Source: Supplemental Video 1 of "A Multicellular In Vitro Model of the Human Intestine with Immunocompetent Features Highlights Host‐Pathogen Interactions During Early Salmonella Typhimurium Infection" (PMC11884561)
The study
The authors build a 3D model of the human small intestine by embedding human monocyte-derived macrophages and primary intestinal fibroblasts in decellularised pig small intestinal submucosa, covering it with a human enteroid-derived epithelial layer, and later exposing it to Salmonella.

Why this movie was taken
It is part of the basic description of the model, apparently without bacteria. Red is taken to be CellTracker Deep Red, the dye the methods give for macrophages in live imaging; fibroblasts, epithelium and matrix are not shown. The view is a single 3D rendering (Imaris) of a confocal stack (20x objective), seen obliquely in a white bounding box with a grid. Scale bar 100 µm. A clock is printed, but it reads 0:00:29 in the first frame and 0:00:23 in the last, so playback may loop or reverse; the paper gives no frame interval, and the clock may not be real time.

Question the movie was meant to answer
What do the labelled macrophages do over time within the tissue model, and do they keep or change their positions?

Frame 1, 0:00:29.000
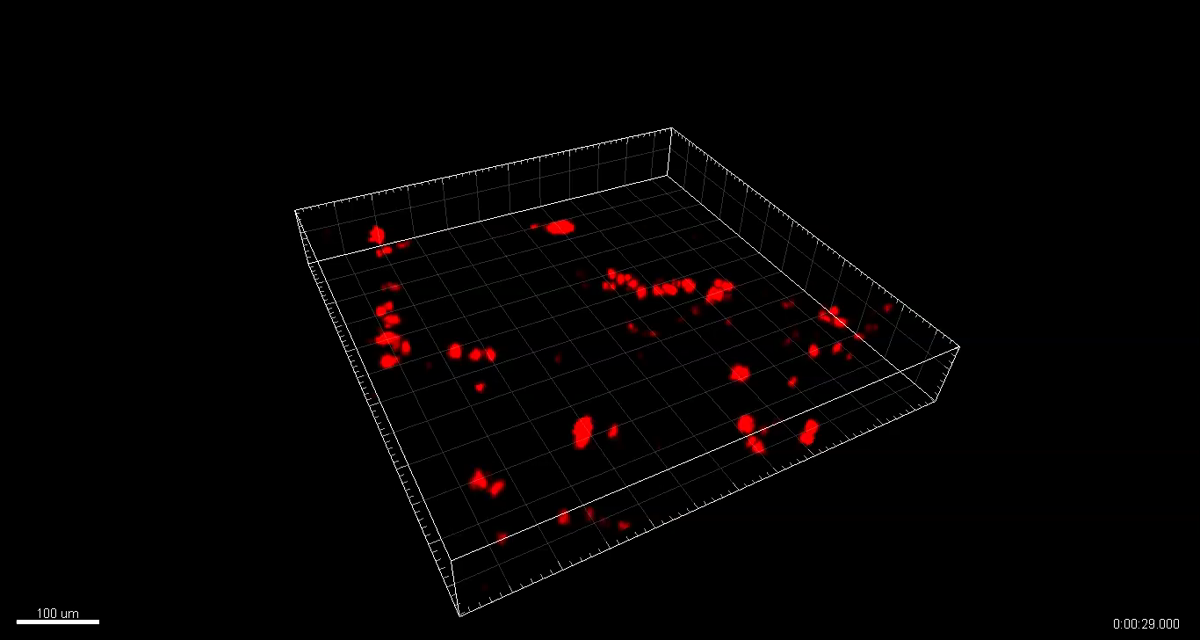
This model rebuilds the wall of the human small intestine. Monocyte-derived macrophages and intestinal fibroblasts sit in decellularised pig submucosa, a collagen-rich matrix, beneath an enteroid-derived epithelium. In the gut, macrophages of the lamina propria clear dead cells and engulf microbes that cross the epithelium, while fibroblasts maintain the matrix and supply survival signals. In mouse intestine the mature ones are largely sessile, even beside an injury (PMC7067862), so holding position would be normal behaviour. Only the macrophages are visible here, through CellTracker Deep Red, a dye retained in the cytoplasm, so it marks where cells are rather than their activation state. The movie asks whether they migrate through the matrix or hold their positions, apparently without bacteria to attract them.

At this moment the macrophages are unevenly scattered, some alone and others in small groups, including a chain of closely spaced cells. Most bodies are compact, roughly 15–20 µm across, with no long protrusions resolved; the larger ones are probably several touching cells. The chain may follow a matrix fibre or fold, or reflect how the cells settled at seeding, but the matrix is unlabelled. Fainter bodies could be deeper cells, cells with less dye, or labelled fragments. One frame cannot show whether any cell is moving.

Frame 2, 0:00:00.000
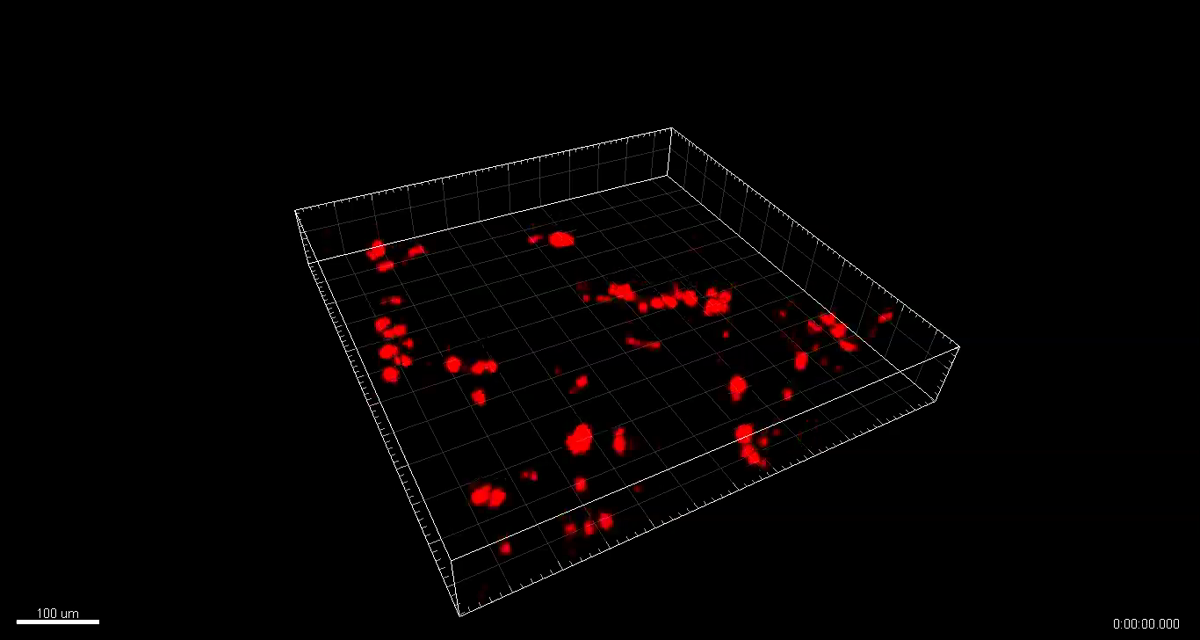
Most macrophages hold their places in the matrix while a minority change position or shape. The clock has restarted, so this is probably the start of the recording and the first note described its end; I read the changes from 0 towards 29. The chain, the groups along one edge and the large central body are recognisable at both times. Nearly all are offset together by a similar amount, so the tissue or stage drifted rather than the cells migrating in concert.

Against that shared offset, two touching macrophages near the front are separated by 29, and clumped cells at one end of the chain are more spread out. Such local rearrangement fits macrophages probing and pulling on nearby matrix. A thin link between two small bodies, perhaps one stretched cell, is no longer visible by 29. Several isolated bodies are present only now, and a front group only at 29; these may have migrated, moved in depth or changed in dye signal. Two widely separated times cannot give their paths.

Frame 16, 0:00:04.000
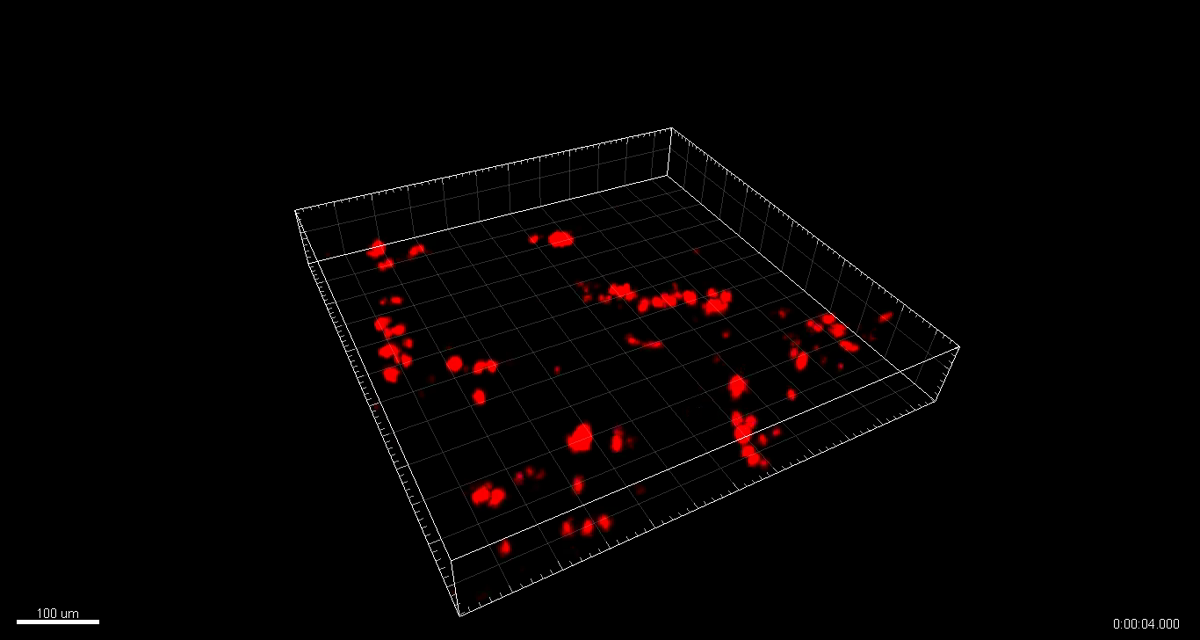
Most macrophages stay anchored, but one small group crosses the tissue model and reaches another group. The isolated body behind the large central macrophage shows two lobes by clock 1, becomes two stepped rows at 2, lies well toward the front at 3 and abuts the front group at 4, where two new lobes appear. It covers roughly 190 µm if it stays at one depth, mostly after clock 1, assuming the same group is followed throughout. The steps, very roughly 10 µm apart, probably mean that it advanced between one optical section and the next.

Neighbours barely shift, so tissue drift cannot explain this. A faint speck also appears to travel about 100 µm between 2 and 3, in much the same direction and with the same stepping. Macrophages that wander on fibrillar collagen average about 1.6 µm per minute (PMC6478854), so crawling would need several minutes per section. Loosely attached cells and debris carried by fluid are therefore more likely. Contact alone does not show attraction or adhesion. This displacement explains one body the earlier note found only at the start.

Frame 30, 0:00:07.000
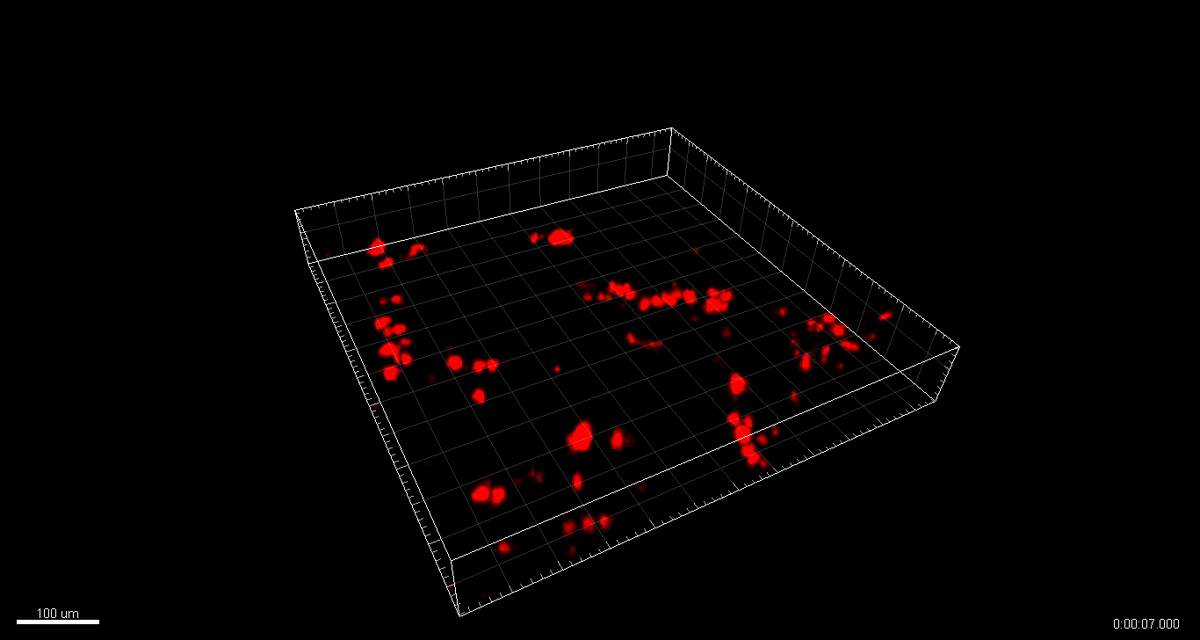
Most macrophages remain anchored in the matrix, with no second long crossing like the one before clock 4, but one smaller neighbour changes sides. In the cluster by the side edge, a small body touches the larger macrophage on one flank at 4 and 5. By 6 that flank holds only a dim spot, and a compact body lies against the opposite flank. By 7 a gap has opened, very roughly 30 µm centre to centre. The neighbour probably slipped past or over the larger cell, in the same general direction as the travelling group, though a different cell rising from another depth is possible. Division is less likely, since monocyte-derived macrophages rarely proliferate and no rounding or furrow is resolved.

The stretched body in front of the chain dims along one arm, so the link missing by 29 is already weakening here. That arm may be thinning, retracting or leaving the imaged depth. Several small bodies near the front also dim while a faint one appears beside them. The brightest cells saturate this display, so their persistence cannot exclude bleaching, but bleaching would not make a new body appear.

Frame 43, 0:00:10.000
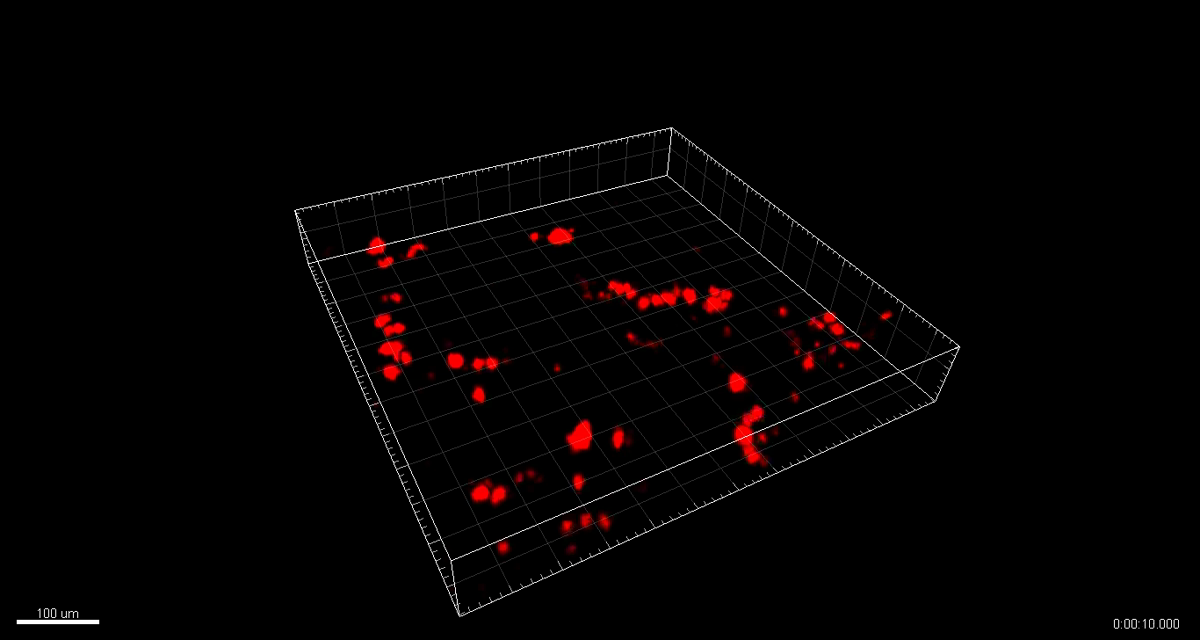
The macrophage group at the front edge, which received the travelling cells by clock 4, now rearranges while most other macrophages keep their places. Its two upper lobes form a fork until about clock 8. The outer lobe then shifts across the top, lies almost in line with the group by 9, and leans to the opposite side by 10, very roughly 25 µm from where it began. The larger cells below barely move, so this is not tissue drift.

The lobe stays in contact with the group, so it is probably tethered there, which goes a little beyond mere contact. A weakly attached cell pivoting in fluid would look like this, and so would a macrophage crawling over its neighbours. The sweep is slower than the earlier crossing, so speed decides less here.

In the cluster along the side edge, the body that crossed to the other flank of the larger macrophage is still elongated at 8. It becomes compact and lies slightly farther away by 10, among small dim spots, at least one of which was there before. The pair thus remains apart, so the separation was not flicker, and the mover has slowed.

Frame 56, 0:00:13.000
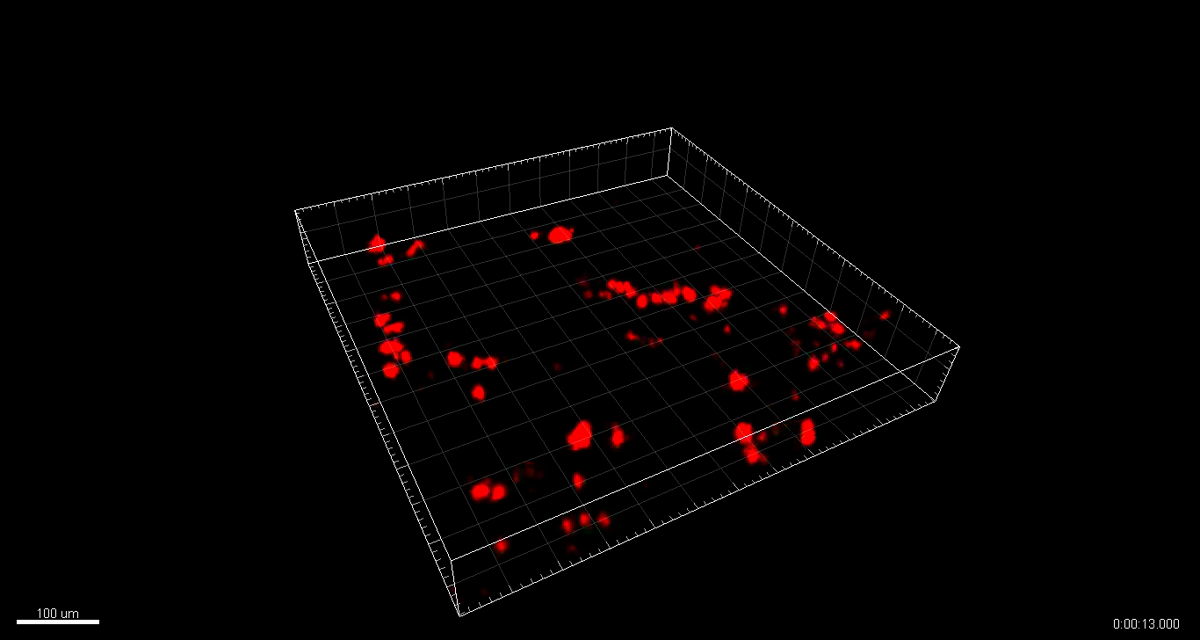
The macrophages that had lodged on the front group leave it, showing that their contact was temporary, while the larger cells beneath stay anchored. By clock 11 both upper lobes have come away as a stepped, broken cluster, much like the one at 2, so they were probably moving while the optical sections were collected. By 12 most of the signal has gathered into one body nearer the side corner, with a small spot trailing it. By 13 that spot has nearly faded and the body is compact and slightly elongated, very roughly 70 µm from where the lobes sat. Most of the displacement comes before 12, so the cells have slowed.

This sequence of travel, holding on, release and travel suggests weak, reversible attachment. It fits loosely attached cells caught and freed by fluid better than stop-and-go crawling, which would need very slow sectioning. The trailing spot could be a retracting tail or a shed fragment.

The thin arm in front of the chain now shows as separate faint beads. They could be fragments, or parts of one cell joined by a bridge too dim to see.

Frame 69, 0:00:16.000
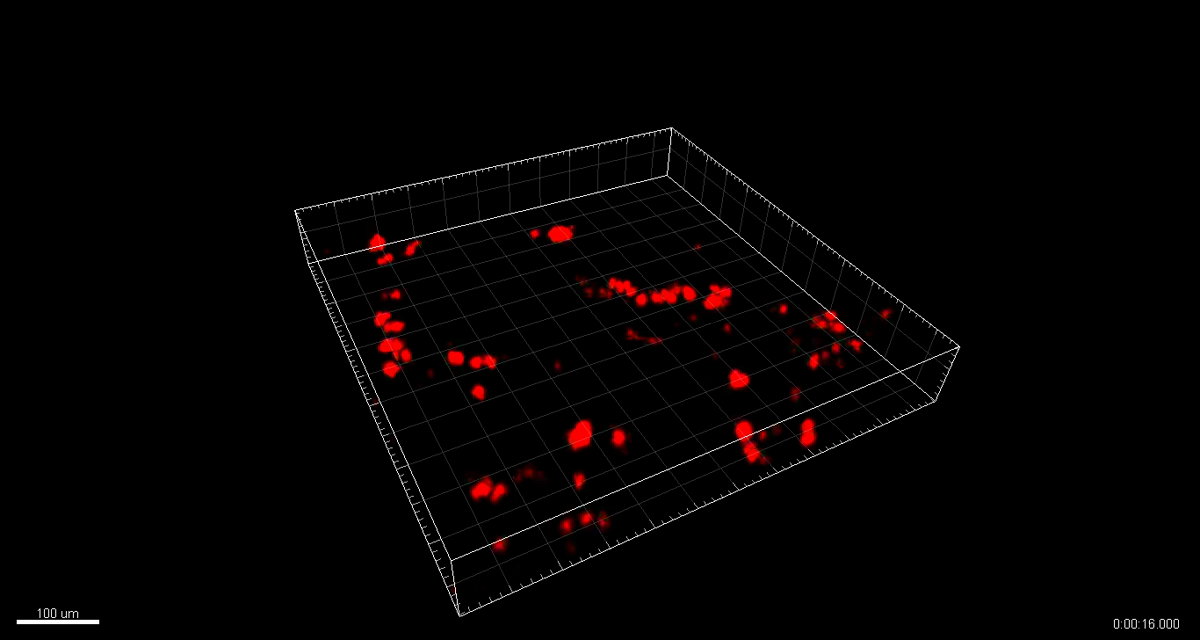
The macrophages that left the front group have stopped travelling: their body near the side corner keeps its place from 13 to 16, as do nearly all its neighbours. It narrows in the middle by 15 and shows two stacked lobes by 16. Since two lobes also arrived at the front group by 4, this is probably the same pair of cells still together, now lodged again. One cell changing shape is possible, and division remains unlikely. A second halt after a second move supports intermittent, reversible attachment, most simply of cells carried by fluid and caught again.

The beads in front of the chain are rejoined by a thin, curved link by 14, which persists to 16. They are probably parts of one stretched macrophage whose thin bridge can fall below detection.

The smaller macrophage beside the large central one gains a faint extension toward the front by 14, which is still present at 16. This could be slow membrane probing by an anchored cell, or a labelled fragment lying against it. The faint spot at its side is not new; it was there in the first clock units.

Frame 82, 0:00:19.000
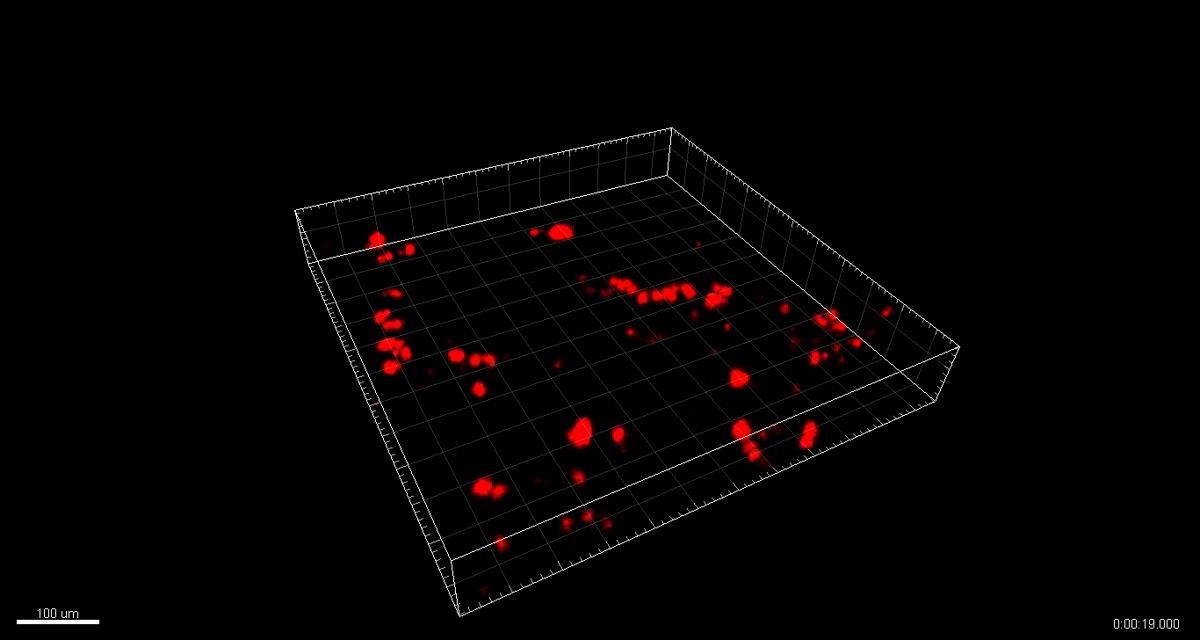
The macrophages are in a quiet phase: nearly all hold their places, and the pair lodged near the side corner stays put apart from a slight tilt of its two lobes, so this halt has now lasted about six clock units. A long pause after a fast transit shows that movement is episodic, but a cell caught on matrix and one gripping it would look alike.

Change is confined to the dimmer or thinner bodies. Beside the two-cell group toward the front, a diffuse cluster of spots fades sharply by 17 and is only a trace by 19, while its neighbours stay visible. It also dimmed around 8 and 13 and then recovered, so it probably hovers near the limit of the imaged depth; break-up is possible but less supported. It does not approach the group, so engulfment is unsupported. In front of the chain, the link is lost again by 17 and one arm dims by 19, leaving a compact bead. Since this link comes and goes, lasting retraction remains unproven. In the far corner, an elongated body becomes rounder by 17 and stays so with its total signal unchanged, perhaps a macrophage withdrawing an extension.

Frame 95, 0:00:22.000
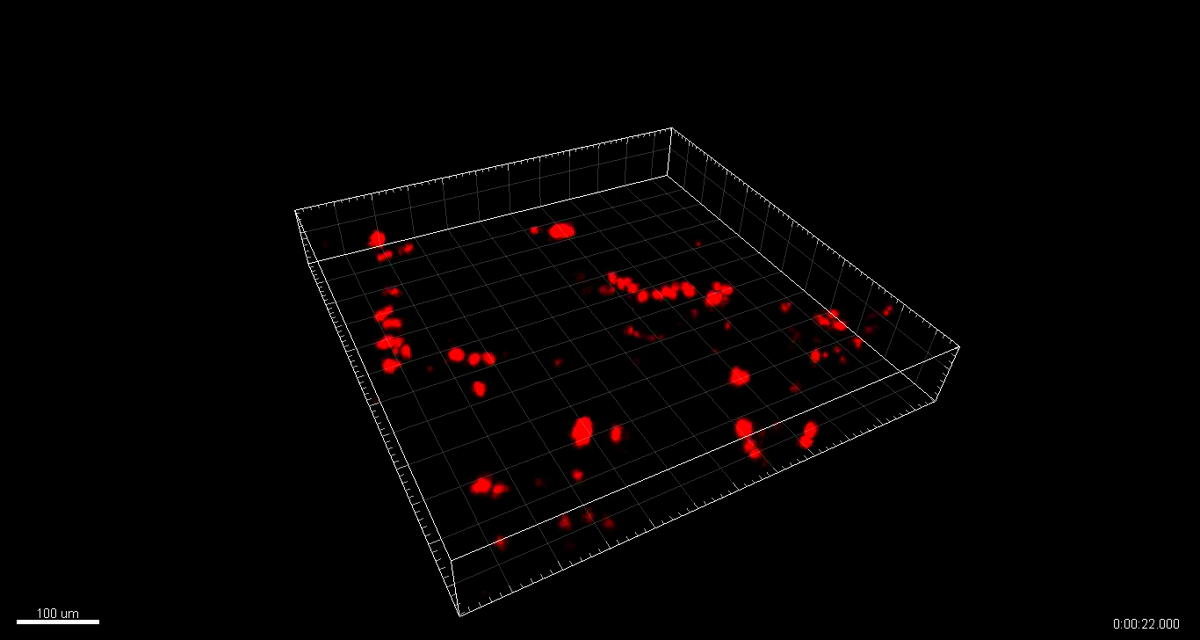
The quiet phase continues: nearly all macrophages keep their places, and the pair near the side corner is still lodged, extending its halt to about nine clock units. No cell makes another long crossing, so most of this population seems to be held by its matrix or neighbours, though whether by active adhesion or simple confinement is unresolved.

The stretched body in front of the chain again shows a faint tail joining its beads by 20, still present at 22. This repeated return favours one thin, extended macrophage hovering near the detection limit, and argues against lasting fragmentation. At the chain's end, one lobe stands out more and a dim neighbour brightens, perhaps cells shifting slightly or rising into better view.

Several small bodies near the front edge dim further without moving apart, continuing a slow fade under way since the early clock units. Some larger macrophages at the front also lose a little area, while the large one on the far side does not. Because the whole population is also drifting slowly together, depth drift is a likely cause, but bleaching of thin or weakly labelled cells cannot be excluded. Separate cell deaths are not needed to explain it.

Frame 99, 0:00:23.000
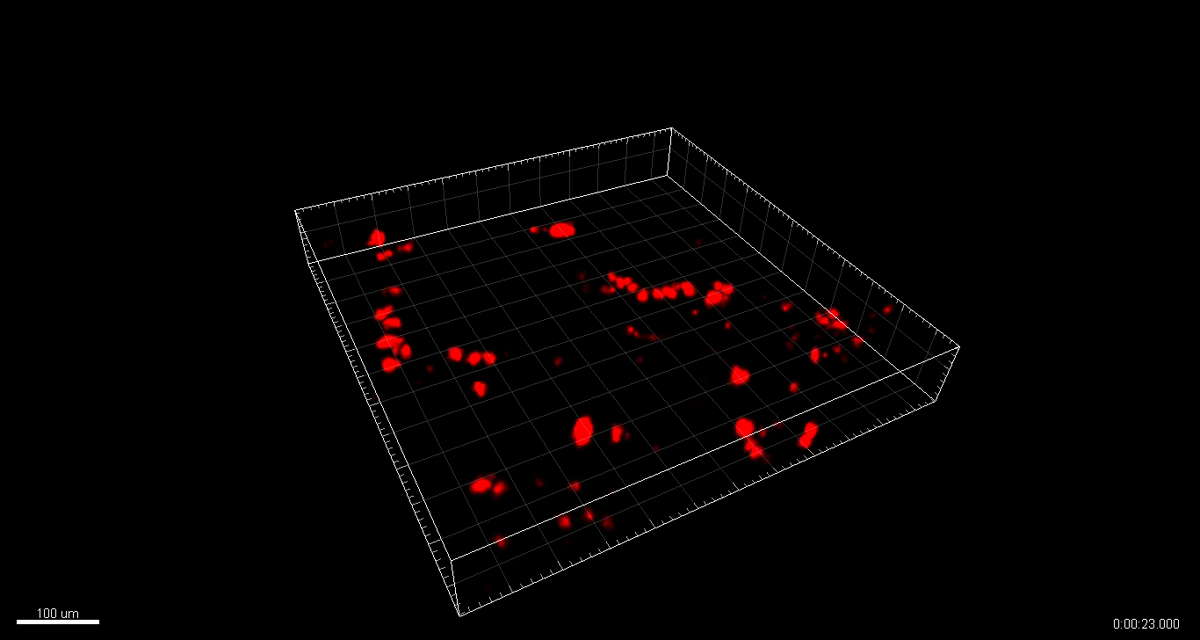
Nearly all macrophages stay in place over this short interval, and the pair near the side corner remains lodged, about ten clock units into its halt. Small dim bodies change individually: one in front of the large central macrophage fades, while one behind the front group brightens and a small spot appears against that group's side. Because these changes run in opposite directions, uniform bleaching or a simple shared depth shift cannot explain them all. Single cells or thin extensions may be moving slightly in depth, but one step cannot separate that from flicker. The stretched body in front of the chain keeps its faint tail.

Up to this point, the movie shows a mostly stationary population with local rearrangement, one pair making intermittent long moves and one smaller neighbour changing sides in the side cluster. That fits macrophages retained within the matrix, but position alone does not establish adhesion, viability or immune activity. The travelling pair was more likely carried by fluid than crawling, because its outline was smeared in steps during each move and a speck appeared to travel with it, but the missing time scale leaves this unproven.

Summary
In this model of the intestinal wall, macrophages sit in decellularised submucosa with fibroblasts, beneath an epithelium. CellTracker shows only where the macrophages are. Most held their places from clock 0 to 29: the chain, the edge groups and the large central cell keep their arrangement, apart from a slow drift of roughly 10 µm shared by nearly all.

The clear exception is one small group, probably two cells. It travelled roughly 190 µm, mostly between 1 and 4, and met a front group. One lobe swung across that group from 8 to 10, then both left. By 13 they had lodged about 70 µm away, where a two-lobed body remains at 19, 23 and 29. This explains the group that at first seemed new at 29.

Other changes were local: in the side cluster a small neighbour appeared to pass to the other flank of a larger macrophage between 5 and 6 and was apart from it by 7, a front pair opened gradually by 29, and several small bodies faded. The matrix probably confines most cells, while a few are only weakly held.

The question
The movie partly answers the question. Most labelled macrophages keep their relative positions, clearest in the matching layouts at 4, 13, 19, 23 and 29. In mouse intestine, mature lamina propria macrophages are also largely sessile (PMC7067862). A minority rearrange within groups, and one probable pair changes position: it is on the front group at 4 and near the side corner by 13, where it stays to within about 10 µm. Clock 1 to 4 and 10 to 13 cover its two moves.

The movie does not prove whether these cells crawl or are carried, because the clock's real scale is unknown. Being carried is more likely, since the pair appears stepped at 2 and 11, as if it moved between optical sections. Nor does it show adhesion, viability, engulfment or immune activity, and with matrix, epithelium and fibroblasts unseen, it cannot say what holds the cells or whether they patrol.

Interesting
First, the travelling pair stopped twice, between fast moves, and a faint speck appeared to travel in much the same direction between 2 and 3. Macrophages wandering on fibrillar collagen average about 1.6 µm per minute (PMC6478854), so crawling would need several minutes per optical section. I am confident of the displacement, moderately confident that it is the same pair, and lean toward loosely attached cells carried by fluid. Faster imaging with known intervals, fluid tracer beads and actin or integrin inhibitors would test this.

Second, several small bodies faded while larger ones stayed bright; a diffuse cluster of spots beside the two-cell front group dimmed and recovered twice, was a trace by 19 and is unseen at 29. They could be cells leaving the imaged depth, bleaching weakly labelled cells, fragments or dying cells. The brightest cells saturate the display, so their persistence does not exclude bleaching. The fading is clear, the cause is not. Deeper stacks with a death dye and a stable second label would help.

Third, the chain kept its linear order throughout, so its cells may follow a matrix fibre or fold. Confidence is low, because seeding could also produce it. Collagen second-harmonic imaging would test alignment, and following cells from seeding would show whether the chain forms by migration.

